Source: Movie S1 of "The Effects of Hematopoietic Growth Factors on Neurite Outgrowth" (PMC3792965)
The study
The authors culture cortical neurons from embryonic day 18 Sprague-Dawley rats and test whether two blood-cell growth factors, stem cell factor (SCF) and granulocyte colony-stimulating factor (G-CSF), affect the growth of neurites (the processes a neuron sends out), and which signalling pathways are involved.

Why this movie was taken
It is the untreated control of a three-movie set; the other two show neurons given SCF+G-CSF, without or with an NFκB inhibitor. Here the neuron receives culture medium only. Cells were seeded at low density on a poly-D-lysine-coated glass-bottom dish and kept at 37°C and 5% CO2. Single panel, bright field on a confocal microscope with a 40x air objective; no fluorescent marker, so grey levels do not report any molecule. Filmed from 8 to 26 h after seeding. The methods state one image every 30 min, but the file holds about 107 distinct frames, so the true interval is uncertain. No clock is printed. Scale bar 25 µm.

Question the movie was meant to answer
How do the shape and any neurites of a cortical neuron in medium alone behave over this period, as a baseline for the treated cells?

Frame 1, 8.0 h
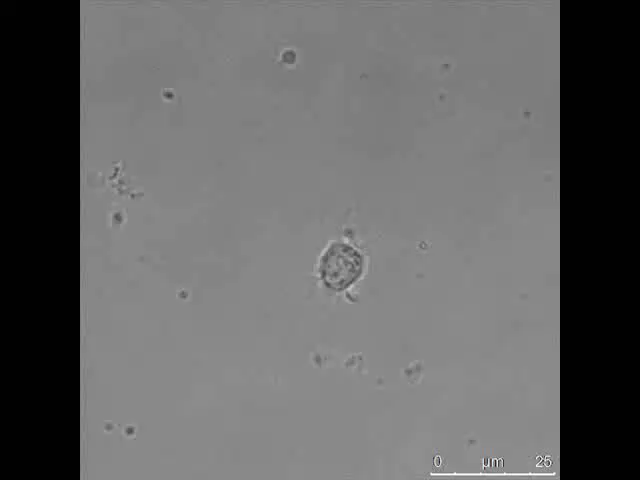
A cortical neuron taken from an embryonic day 18 rat has lost its original processes during dissociation and must rebuild its shape alone on poly-D-lysine, a positively charged coat that holds the membrane but carries no specific guidance cue. In cultures of this kind, the soma first spreads a thin, actin-rich lamella with filopodia. Microtubules then push into parts of that rim and stabilise them as short neurites, and typically after a day or so one of these outgrows the rest as the axon. With no neighbouring neuron in the field and only medium supplied, this cell shows what its intrinsic program achieves, the baseline against which SCF+G-CSF will be judged.

At 8 h the neuron is still at the start of that sequence. Its soma is compact and slightly angular, about 9–10 µm across, with a sharp edge and granular contents, probably organelles around a large nucleus, which suggests an intact cell. It has no established neurite. Faint, short irregularities fringe the edge, perhaps filopodia or a thin lamella, and two small bodies sit against opposite sides of the soma. These could be budding protrusions or stuck fragments of dead cells like those scattered nearby; whether they extend or move with the membrane will decide.

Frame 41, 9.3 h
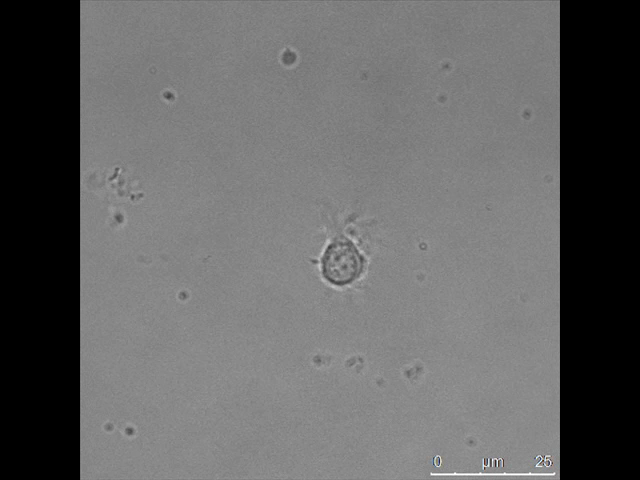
The neuron is turning a sparse fringe into a one-sided protrusive front. From the pole carrying the upper small body, thin filaments appear by about 8.6 h and form a ragged fan by 9.0 h, reaching roughly 6–7 µm beyond the soma. These are probably filopodia with thin lamella between them, driven by actin polymerising against the membrane and gripping the poly-D-lysine. The body at the opposite pole changes from a rod touching the soma to a rounder shape about 1.5 µm farther out, with a visible gap, then is gone, while nearby debris stays put. A retracting protrusion would have moved inward, so a fragment that came loose is the likelier reading, although a membrane link too thin to see is possible. The upper body, now within the fan, may be a ruffle or trapped debris.

A short spike has also appeared on one flank, and the soma has rounded slightly and tapers toward the fan. Each change arrives in a single step about half an hour after the last, so its true speed is unresolved. The asymmetry could mark a future neurite site, but no stable shaft has formed, and such fans often retract.

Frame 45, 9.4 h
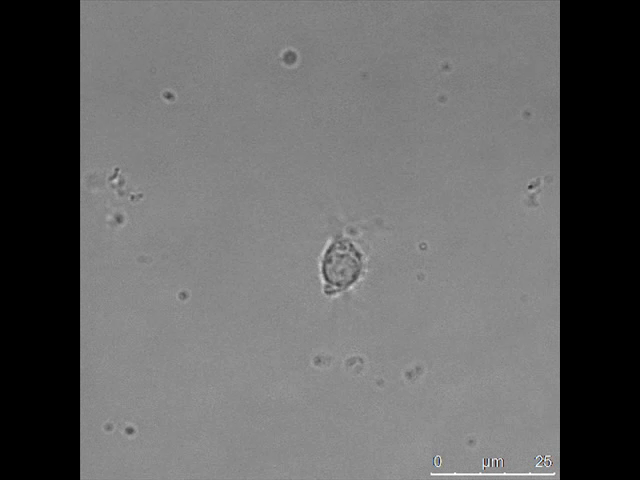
The neuron is withdrawing from its first protrusive front and trying another site, so the one-sided fan has not become a neurite. Most of the fan's filaments are lost or faint and the flank spike is gone, while a blunt bulge, roughly 3 µm wide, has appeared near the opposite pole and the soma has lengthened toward it. Probably actin assembly fell and adhesions released at the old front, and the cortex yielded or new actin pushed outward at the other end. Nearby debris keeps the same focus, so the fan's fading is probably real.

The bulge could be a ruffle, a bleb or a neurite bud; only persistence and a shaft would show microtubule entry. It lies about 4 µm from where the earlier body sat, at the other corner of that pole, so it gives no reason to think that body was a protrusion. The upper body stays put as the fan fades, which favours stuck debris over a ruffle. The contents have also rearranged, with a rounded outline, perhaps the nucleus, now clearer. All this came in one step of about half an hour, so its speed remains unresolved.

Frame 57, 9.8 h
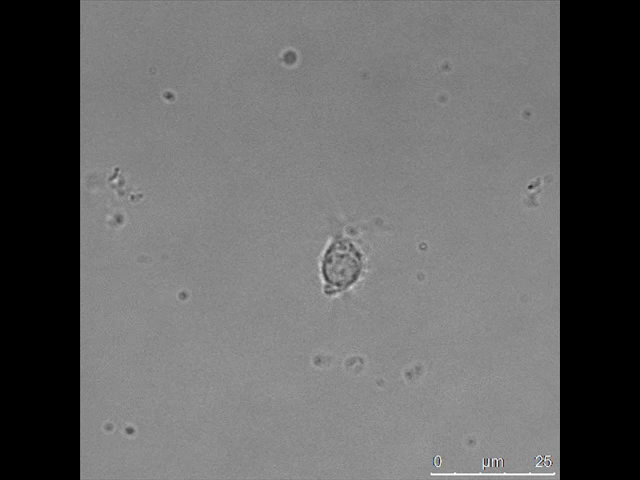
The neuron did not visibly change over this interval. The soma outline, the blunt bulge at the lower pole and the body beside the old front all keep their shape and place, and no neurite shaft has formed. Faint filaments still fringe both poles; they look slightly clearer now, but by no more than image compression could produce, so they do not show renewed growth.

This stillness is not good evidence that the bulge has been stabilised. Even the cytoplasmic granules keep the same arrangement, whereas organelles in a living neuron normally shift within minutes through motor transport and diffusion. The likeliest reading is that one exposure is being repeated, in keeping with the earlier stepwise changes and the 30 min interval in the methods. Whether microtubules have entered the bulge, or it is a passing ruffle or bleb, therefore remains open until the next real change.

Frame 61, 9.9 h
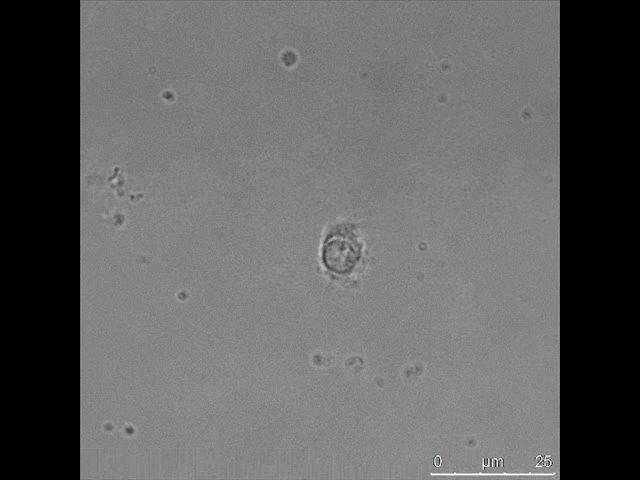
The neuron has abandoned its lower bulge and spread back toward the opposite pole, so that bulge was a transient protrusion rather than a stabilised neurite bud. Granular cytoplasm now forms a cap about 3 µm deep over the old fan site, while a lower, irregular fringe replaces the bulge. Actin-driven spreading with release of adhesions at the other end probably underlies the switch, and organelles may have entered the cap.

The dense, rounded part of the soma has a sharper outline, and its lower edge lies roughly 2–3 µm nearer the cap. This is probably the nucleus with a thin cytoplasmic rim, perhaps carried by cytoskeletal forces, though a focus change could sharpen it. The small body beside the fan is no longer distinct: the cap may have covered or absorbed it, or it detached, as a distant debris cluster evidently did. No neurite shaft has formed, and the whole change falls in one step.

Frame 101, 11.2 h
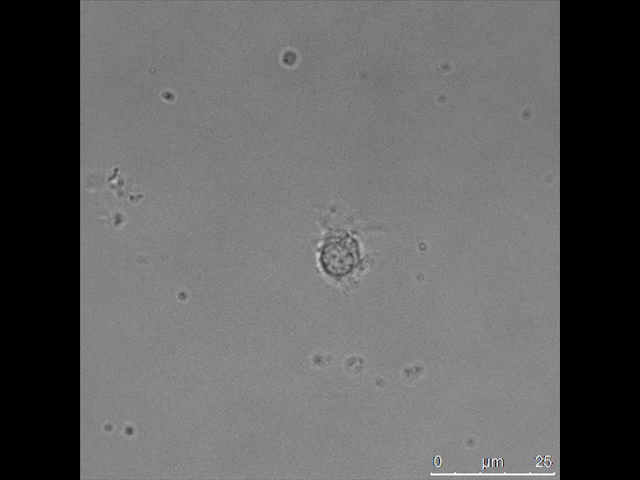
The neuron has pulled in its granular cap and is again probing with thin protrusions, so that spreading was as short-lived as the lower bulge. After an initial pause, probably repeated images, the soma becomes pear-shaped by 10.5 h, tapering into filaments at the upper pole, with a dark, spindle-shaped flap about 7 µm long beside its flank. By 10.9 h the flap is gone, perhaps a ruffle that folded back, though passing debris is possible, and the soma is rounder.

What remains at 11.2 h is a ragged upper fan and a fine, straight process reaching about 8 µm sideways from the upper flank. It is probably a long filopodium or a retraction fibre left as the flap withdrew; it is too thin to call a neurite. A small dark spot in the fan lies about 5–6 µm from where the upper body was lost from view, so it is probably something else, such as a filament tip; the body's old site is still occupied by granular cytoplasm. Several dark spots fill the rounded central region, perhaps nucleoli and condensed chromatin, or overlying organelles, and focus may contribute. Actin remodelling probably continues without microtubules stabilising any site.

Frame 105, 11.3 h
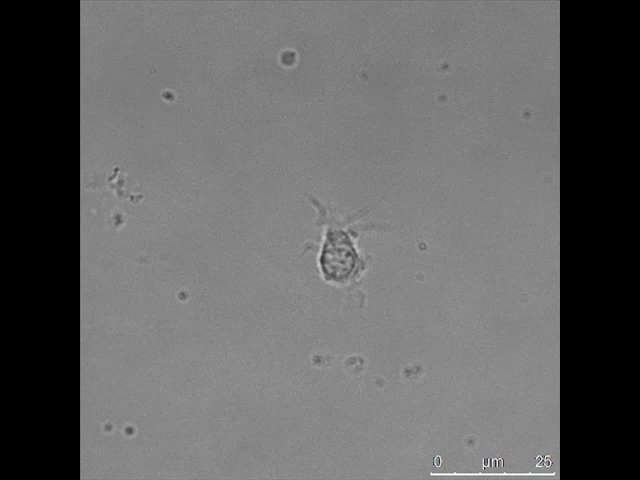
The neuron is polarising its protrusions toward the upper pole again, now with sturdier extensions than the earlier hair-like fringe. Its soma has lengthened from about 9.5 to 11 µm and tapers to that pole, where a curved process roughly 6 µm long and 1–1.5 µm wide has appeared. This is thick enough to be a neurite bud that microtubules could enter, but a folded lamella edge or ruffle would look similar, so persistence must decide.

A second thin process splays from the same pole, while the sideways one remains with little change in reach. The neuron also puts out a small hooked filament on the opposite flank and a faint looped flap about 4 µm below the soma, probably thin lamella, so probing is still not confined to one site. The spot in the fan has gone, but as the soma narrows a dark body comes into view at its upper edge, within about 1 µm of where the upper body lay before the cap formed. That is what debris stuck to the dish and briefly covered by the cell would do. The soma's spots have become streaks, suggesting that some are moving organelles rather than nucleoli, though focus may contribute. All this came in one step.

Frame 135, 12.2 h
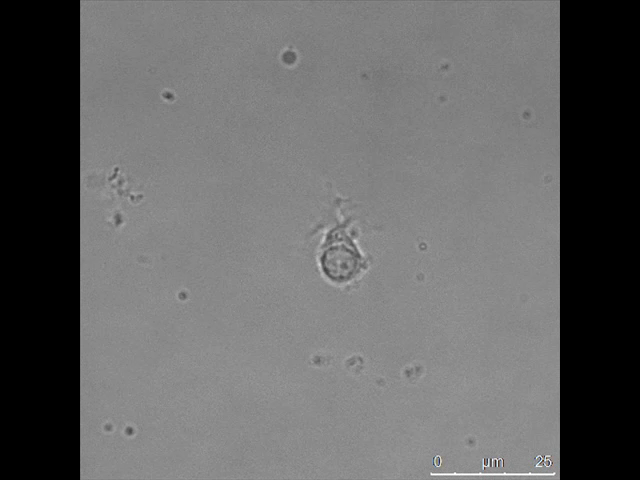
The neuron is gathering its cytoplasm toward the upper pole and sending a new process from it, so its polarity is now clearer in the soma as well as in the protrusions. After an initial stretch of probably repeated images, the curved process is gone by 11.9 h, with a short, dark spike near its site; the lower flap and hooked filament have also gone. The curved process was therefore probably a ruffle or unstable bud.

By 12.2 h the granular cytoplasm forms a cone about 4–5 µm deep, and from its apex a thin process with a splayed tip reaches roughly 5 µm, fainter beyond. The splayed tip could be a small growth cone, but the shaft is new and may yet retract.

The nucleus, probably the round body about 8 µm across with nucleolus-like spots, now sits at the opposite end; a slight focus change may sharpen it. In other cultured neurons, centrosome and Golgi often lie near the first neurite; the cone may hold them here, but nothing identifies them.

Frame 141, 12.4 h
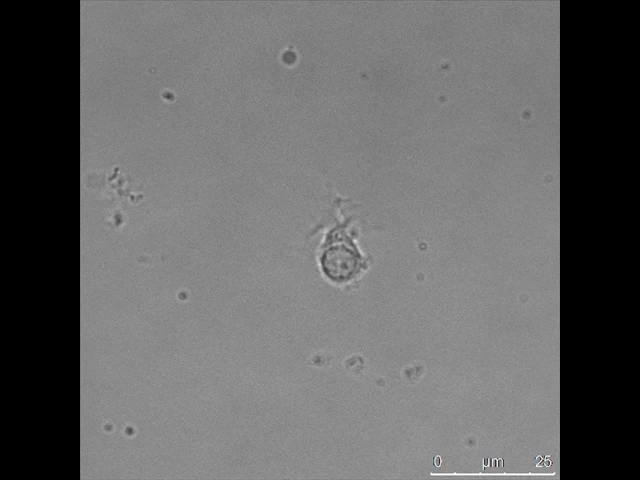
The neuron did not visibly change over this interval. The granular cone, the thin process with its splayed tip at the apex, the short side filaments and the round, probably nuclear body at the opposite end all keep their shape and place, and even the spots inside that body and the granules in the cone hold the same arrangement.

As at 9.8 h, organelles frozen this completely point to a repeated exposure rather than a resting cell, so the persistence of the apical process here does not show that microtubules have entered and stabilised it. The fan, bulge, cap and curved process before it were each lost or remodelled by a later real change, and this process still has to pass that test. A neurite would keep its shaft and lengthen or thicken, with the tip still exploring, whereas a passing filopodial bundle would shorten back into the cone.

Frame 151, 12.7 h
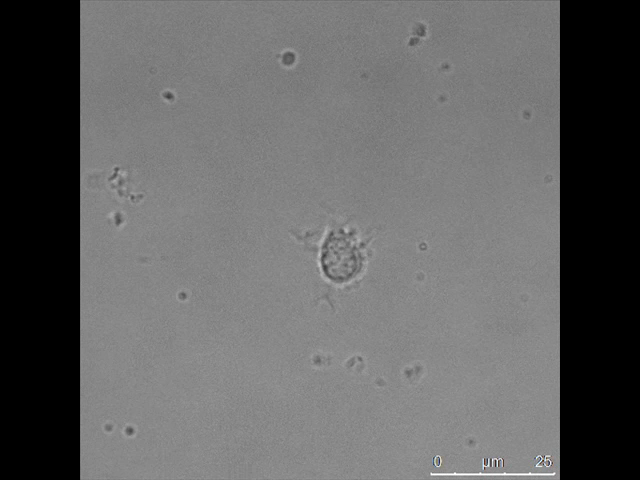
The neuron has withdrawn its apical process and is probing from several sides again, so this process also failed the test for a neurite. Its shaft and splayed tip are gone, leaving only faint filaments at that pole, and the cone has broadened into the rest of an oval soma about 11 µm long. Without lasting microtubule support, the actin-based process was probably pulled back as its adhesions released.

Granules now fill the soma and the round nuclear outline is no longer distinct. Organelles have probably spread back over the nucleus as the cone relaxed, although a focus change could also hide its edge.

The neuron meanwhile extends a ragged, branched process about 6 µm from the upper flank, where a short filament lay before, and shorter spikes opposite. A forked filament below the soma has no visible link to it, so it may be the edge of a thin lamella or a retraction fibre. The polarity seen at 12.2 h was therefore temporary.

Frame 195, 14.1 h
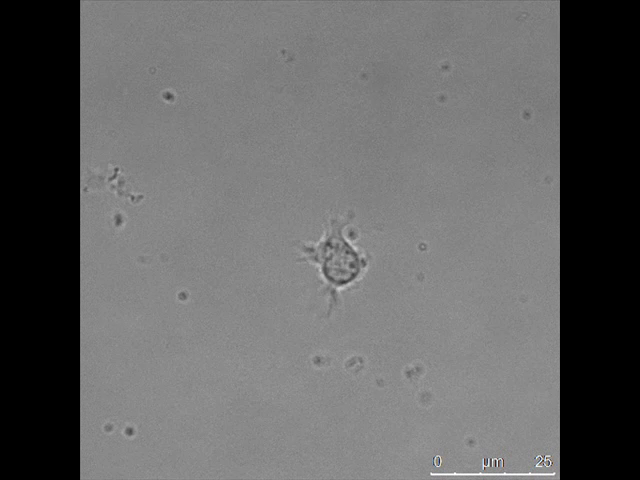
The neuron is now concentrating its protrusions into three separate sites, a more multipolar form than the diffuse fringe. By 13.2 h it has lost the flank process and put several fine filaments out from the lower pole, where the forked filament lay; that filament was therefore probably part of the cell's own thin margin. By 13.9 h a dark, splayed tuft replaces them at one lower corner, and the flank process has regrown.

At 14.1 h the lower pole bears one tapering process about 6 µm long, the flank a shorter splayed one, and the upper pole a broader extension about 5 µm long. Local actin bundling and adhesion, with the membrane between sites held back, could produce this, and in similar cultures it precedes minor neurites, which themselves extend and retract before one becomes an axon (PMC10913830). No site has yet proved stable.

The soma is rounder, with a clearer, probably nuclear outline. A round body about 2.5 µm across stands clear beside the upper extension, within about 1 µm of the place it held at 8.0–9.4 h and again, against the soma edge, from 11.3 h. It is therefore not new, and such a fixed position makes debris stuck to the dish likelier than a bleb or drifting fragment.

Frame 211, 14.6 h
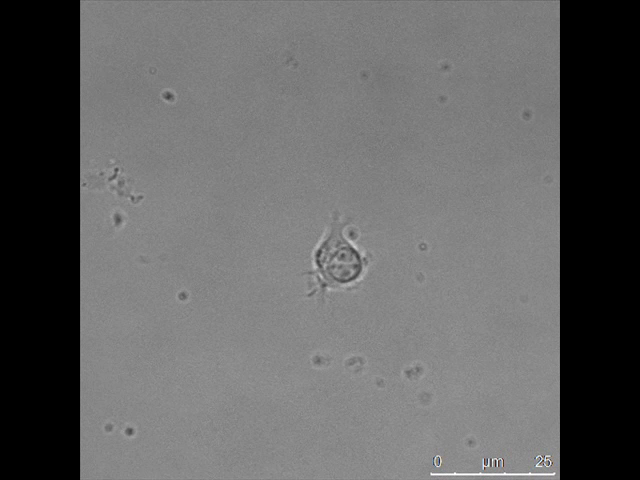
The neuron has dropped two of its three protrusion sites but kept the upper one, which has now outlasted a real change. After probably repeated images to 14.4 h, one step removes the flank process and the tapering lower process, and a tuft of spikes up to about 4 µm long appears at the lower corner between them, where a splayed tuft stood at about 13.7 h. Actin bundles there probably disassembled and reformed at a site used before. The flank process had also survived one change, from 13.7 to 14.1 h, before it was lost, so lasting through a single half-hour step is not proof of stability.

The upper extension is now a smooth cone continuous with the soma, with fewer filaments at its tip. Microtubules and cytoplasm may have begun to fill it, but it has not clearly lengthened, so membrane tension across a thin lamella could explain the shape.

The nucleus, about 7 µm wide with nucleolus-like spots, is sharply outlined and off-centre, with granules crowded along the flank; focus may help. The round body beside the cone has stayed put, which argues against a bleb, normally retracted within minutes, and favours stuck debris or a lasting vacuole.

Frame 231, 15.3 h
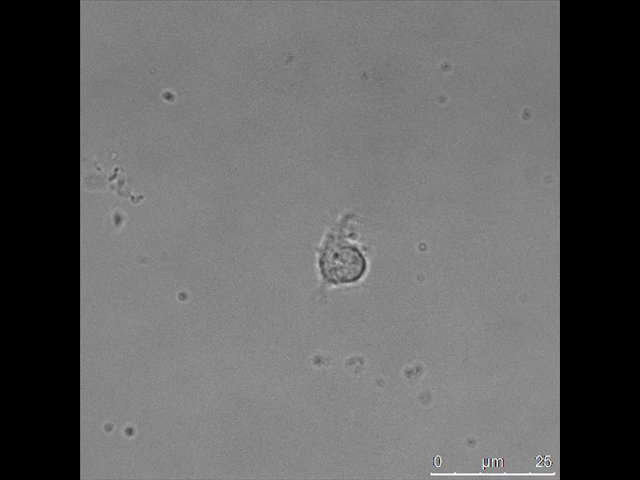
The neuron has remodelled its upper cone rather than extending it, so that cone now looks more like stretched lamella than a neurite shaft filled with microtubules. Nothing visibly changes until 14.9 h, probably because one exposure is repeated; then a single step replaces the smooth cone with a ragged, granular margin and a hooked process about 5 µm long. The hook reaches no farther than the old tip, so material was probably reshaped as actin turned over, without net outgrowth. It could be a curling filopodial bundle or a folded lamella edge, like the lost curved process of 11.3 h.

The neuron has also withdrawn its lower tuft to a faint strand, perhaps a retraction fibre, and its soma is rounder. The small round body keeps its place beneath the hook while the membrane changes around it, which favours stuck debris. The nuclear boundary is less distinct, from overlying organelles or focus. The upper pole remains the favoured site, but still has no stable neurite.

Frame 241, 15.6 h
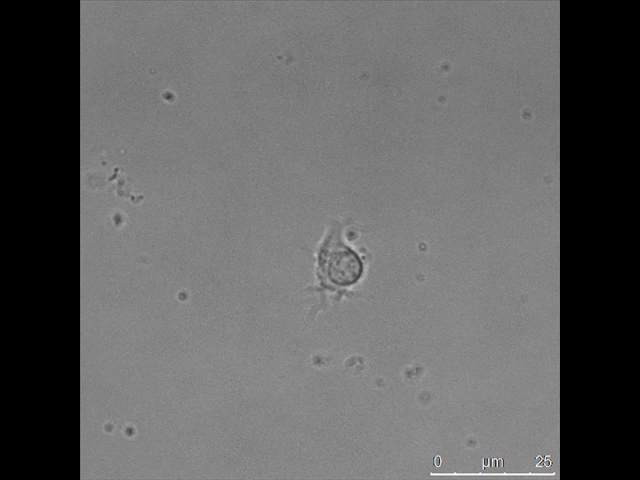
The neuron has reabsorbed the hook and rebuilt a smooth upper cone while protruding again from the lower pole, giving it a more bipolar form. The hook was therefore another transient ruffle or filopodial bundle. The cone, about 5 µm deep with a faint, frayed tip, resembles the one at 14.6 h and reaches no farther than the hook did. Its return shows that the neuron keeps favouring this site, perhaps through lasting adhesions or a local microtubule bias, but not that a shaft has stabilised.

At the lower corner, where only a faint strand remained, a branched process now reaches about 7–8 µm, with shorter spikes beside it. New actin bundles probably formed there, possibly along the old strand.

The nucleus, about 7 µm wide, is again sharply outlined and off-centre, with granular cytoplasm along the opposite flank leading into the cone; focus may contribute. The small round body now stands clear of the cone without moving, further favouring stuck debris over a vacuole.

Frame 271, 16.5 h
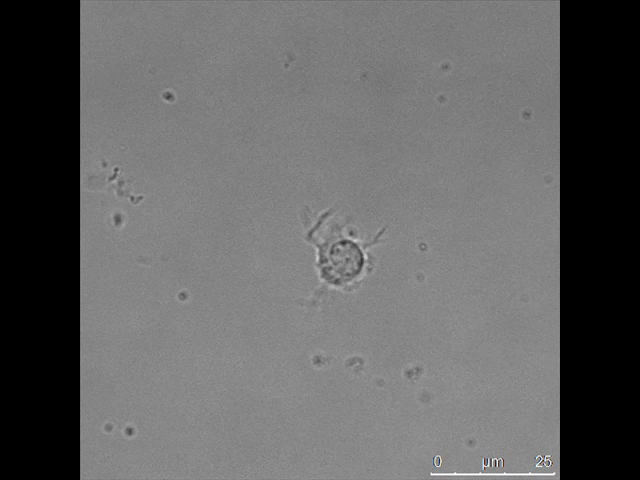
The neuron is breaking up its bipolar form and reopening a broad protrusive front at the upper pole, so the rebuilt cone also failed to become a neurite. After an initial stretch of probably repeated images, by 16.1 h the cone has faded to a thin veil and the nucleus has moved roughly 1–1.5 µm toward it. The lower process becomes faint near the soma but dark at its tip, which does not advance, suggesting thinning rather than growth.

By 16.5 h that process has shrunk to faint remnants. The neuron instead puts out a dark, straight process about 7 µm long from the upper flank and a fine spike about 5 µm long opposite, with thin membrane between. These are probably actin bundles flanking a lamella; the thicker one could also be a folded edge.

Granules now gather below the nucleus, away from this front, so protrusion does not need the cytoplasmic cone seen at 12.2 h. The small round body stays put, consistent with stuck debris.

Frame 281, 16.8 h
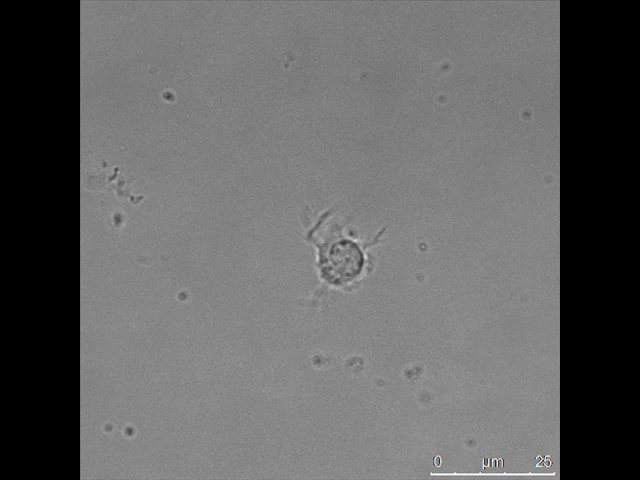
The neuron did not visibly change over this interval. Its thick upper-flank process, the finer spike opposite and the thin membrane between them keep their length and angle, the lower remnants are no fainter, and the granules below the nucleus and the spots within it hold the same arrangement.

As in earlier still stretches, organelles this fixed point to a repeated exposure rather than a quiet cell, so the front has not yet been shown to last. A lamella with actin bundles at its flanks would normally be remodelled within minutes by polymerisation at the edge and rearward flow. The next real change should help separate the readings of the thicker process: a folded edge would flatten or sweep sideways, an actin bundle would probably shorten or be replaced, and a neurite would keep its base and gain a shaft filled with cytoplasm.

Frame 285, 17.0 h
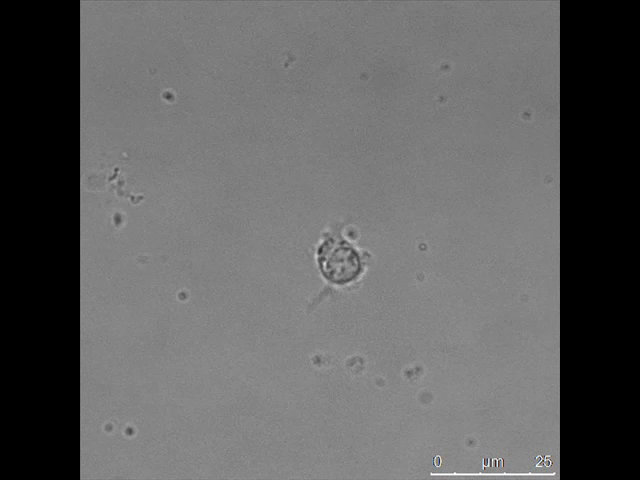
The neuron has collapsed its upper front and protruded again from the lower pole, so the thick upper-flank process was not a neurite: it vanished in one step without leaving a shaft. Its finer partner and the membrane between them are also gone, leaving only a low, ragged margin. Actin there probably disassembled as adhesions released, though one step cannot tell a folded edge from an actin bundle. A slight focus change could hide thin membrane, but hardly so thick a process.

At the lower corner, where remnants lay, the neuron now has one faint, straight process about 6 µm long. This site has protruded repeatedly, perhaps along residual adhesions.

The contents have swapped ends: the nucleus lies roughly 1.5 µm nearer the lower pole, and dark granules now crowd the upper flank. Microtubule motors may have moved them, or retracting membrane and cytoplasm displaced them. The small round body stays put, still favouring stuck debris.

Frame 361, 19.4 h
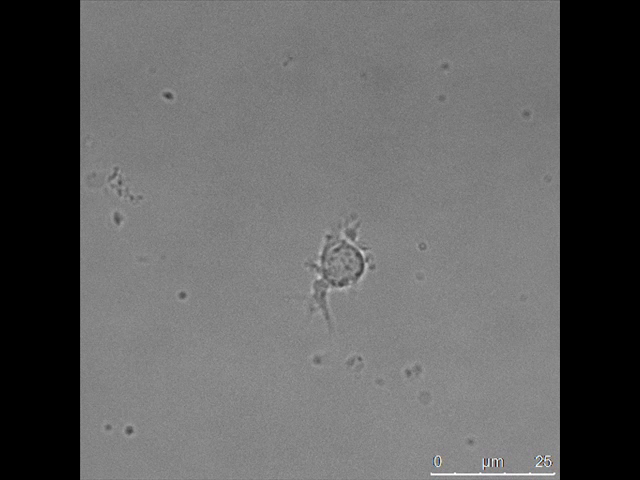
The neuron is now protruding from its lower corner in every image, making this its most consistent site so far, although the process differs each time. After an initial pause, probably a repeated image, the process branches by 17.8 h, while granular cytoplasm extends along the adjoining flank toward it. It then appears bent, splayed and redirected, reaching roughly 7–10 µm without steady lengthening. With half an hour between images, one process being remodelled cannot be told from several made in turn. By 19.4 h its base has thickened to about 2 µm and leads into a tapering shaft about 10 µm long with short side filaments.

Actin-rich branches probably kept testing the substrate until microtubules and cytoplasm entered one of them. The broad base supports this, but it is new, and a contracted, folded lamella could look similar. The soma's low contrast from about 17.9 to 18.8 h is mostly a focus shift, since debris on the dish changes with it.

The upper cone has also re-formed by 17.5 h and lasts to 19.3 h, then gives way to filaments as the lower shaft thickens. Short spikes elsewhere come and go, while small knobs persist along both flanks, perhaps filopodial stubs or small blebs. The small upper body looks joined to the soma only at 19.4 h, with filaments beyond it; it has not moved, so membrane has probably engaged stuck debris.

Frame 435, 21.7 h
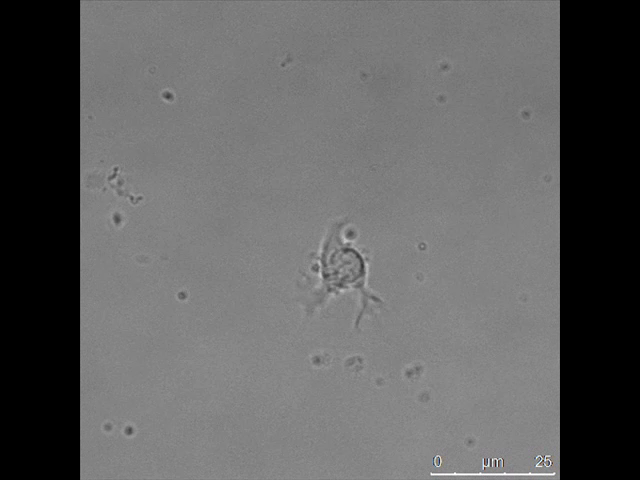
The neuron has lost its strongest candidate neurite and now holds three favoured sites instead of one. By about 19.8 h, the next new image, the thick-based lower process has given way to a faint, splayed fringe, so the 19.4 h shaft was probably a contracted lamella or actin bundle, and any microtubules that entered did not stabilise it. A forked pair of spikes on one flank is equally brief.

From about 20.3 h processes splay from both lower corners, and by 20.9 h they are branched with broader bases. Both largely fade by 21.3 h; then one returns as a forked process about 8–9 µm long, while the other stays a thin veil. Such cycling suggests actin renewal at persistent adhesion sites.

The upper extension, in contrast, rebuilds from about 20.5 h into a cone roughly 5–6 µm deep and survives later changes, perhaps with microtubule support, though its shaft is unproven. The small round body again stands clear beside it, which restores the stuck-debris reading. Dark, streaky contents now crowd the lower flank, probably organelles relocating around the nucleus.

